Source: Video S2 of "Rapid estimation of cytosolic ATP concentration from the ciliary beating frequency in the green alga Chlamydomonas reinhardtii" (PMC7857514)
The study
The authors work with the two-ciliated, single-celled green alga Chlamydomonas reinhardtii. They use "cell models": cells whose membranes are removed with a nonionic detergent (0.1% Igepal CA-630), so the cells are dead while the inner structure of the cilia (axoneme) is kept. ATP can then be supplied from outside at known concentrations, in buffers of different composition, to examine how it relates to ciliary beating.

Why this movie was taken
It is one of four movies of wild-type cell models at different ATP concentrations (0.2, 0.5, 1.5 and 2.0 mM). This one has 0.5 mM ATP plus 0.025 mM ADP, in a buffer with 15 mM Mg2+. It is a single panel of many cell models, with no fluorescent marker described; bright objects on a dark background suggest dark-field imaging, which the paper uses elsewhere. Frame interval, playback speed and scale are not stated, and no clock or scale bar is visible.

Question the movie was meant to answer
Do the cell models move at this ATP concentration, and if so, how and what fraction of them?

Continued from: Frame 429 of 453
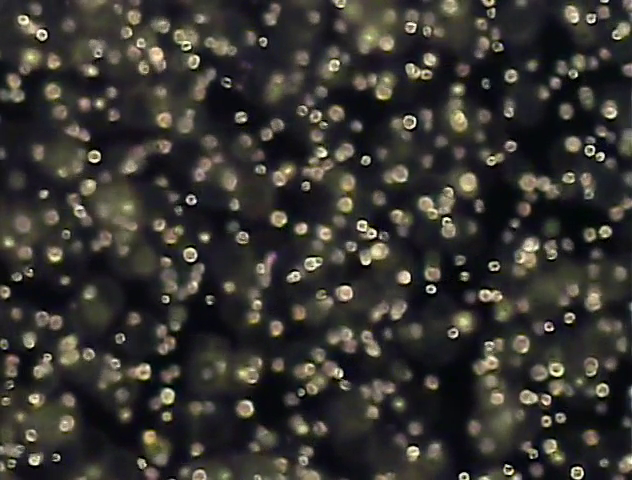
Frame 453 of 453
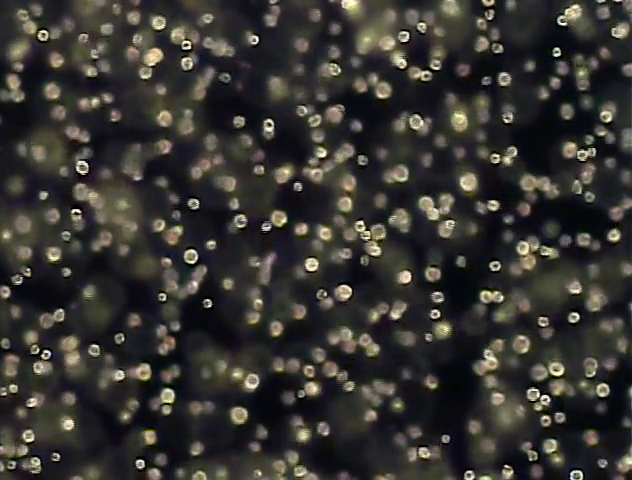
The supplied ATP still powers axonemal beating in the last frame, and turning biases are lasting. At the right, the small ghost circling just above its nearly fixed neighbours, probably the one noted at frame 402, completes another counterclockwise loop in about 17 frames. On the left, a larger model sweeps through most of a wider counterclockwise turn. Right of centre, a small ghost leaves a cluster, heads past a blurred body and bends counterclockwise through about a quarter turn, covering several of its own widths. Below it, the ghost with the 32-frame cycle makes one more narrow reversal as a second approaches it.

So at 0.5 mM ATP with 0.025 mM ADP, roughly two-fifths of the bodies near focus are moving at any time, a share and a speed that have not declined through the movie. About three-quarters of these movers turn by more than 90° within 20 frames; only about one in eight runs straight over that time. With the bath shared, the differences probably lie in each ghost's axonemes and attachments. Circlers go nowhere and contacts can drag neighbours, so this share is approximate, and beat frequency would need resolved cilia.

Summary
These ghosts lack functional membranes, so bath ATP directly fuels axonemal dyneins. Dyneins slide doublet microtubules, and structural links and regulators convert sliding into bends. Cilia are unresolved; individual body paths provide the evidence for beating.

Many models move from the start, and most movers turn. Among those followed long enough, loops take about 16 to 43 frames (median 23), split almost evenly between clockwise and counterclockwise. A central clockwise circler keeps a loop of about 22–24 frames from frame 145 to the end. Some apparent straight runs, pauses and reversals are parts of repeating loops: one ghost right of centre crosses in focus and returns blurred about every 32 frames, probably throughout the movie, and one on the left goes to and fro about every 42. True long runs are few; two ghosts below centre each cover ten body widths or more on gently bent paths (about frames 303–395 and 316–378). Models meet, turn together and separate (frames 236–283), so many contacts are loose.

Neither the moving share nor the speed declines through frame 453, arguing against ATP exhaustion. Many bodies hold position throughout. Shared ATP with such different behaviour points to differences in axonemes, attachment or local confinement.

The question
Yes, models move at 0.5 mM ATP with 0.025 mM ADP: independent, persistent and oppositely turning paths fit self-propulsion, not flow. Roughly two-fifths of the bodies near focus move at any time (about 38–49%, depending on how slow a movement is counted and how sharp a body must be). About three-quarters of movers turn by more than 90° in 20 frames, and about one in eight runs straight over that time.

The share is an estimate. Blurred bodies are hard to score, contact can drag neighbours (frame 98), and start-to-end displacement would miss circlers. Measured the same way, about a third of in-focus bodies move in the paper's 0.2 mM movie and about three-quarters in its 1.5 mM movie. If the three share a frame rate, movers are slightly slower at 0.2 mM and about 1.8 times faster at 1.5 mM, and loops shorten from about 27 to 23 to 20 frames. That agrees with ATP-dependent beating, but these are single fields with different focal layers. Without a no-ATP control, a time scale or resolved cilia, absolute speed and beat frequency cannot be given.

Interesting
1. Turning is lasting but its apparent sense is not always. Of 48 turning ghosts followed for at least 160 frames, 42 kept their sense and six reversed. One at the right turned clockwise every 16–17 frames, flattened to a line near frames 121–145, then turned counterclockwise at the same pace to the end. Its loop plane probably tipped past edge-on. Confidence in a lasting thrust imbalance is fairly high, in its cause low: axoneme loss, damage or intrinsic differences would all do. In other work, demembranated one-ciliated cells under a coverslip turned mostly counterclockwise (46 of 56; PMC12053360); the even split here would fit loops in open fluid, seen from either face. High-speed imaging of both cilia with three-dimensional tracking would test this.

2. Motion is strikingly uneven in one bath, with no late recruitment of still models. Extraction may leave axonemes functional or not, but adhesion could do the same. Confidence in unevenness is high, in cause low. Axoneme staining, non-stick chambers and raising ATP on the same models would help separate these.

3. Close pairs turn together, then separate or widen their gap (frames 258–283, 402), suggesting hydrodynamic coupling or sliding contact without membrane signalling. Confidence is low to moderate because overlap may be projection. Three-dimensional tracking, diluted samples and pairing active models with passive beads would test this.

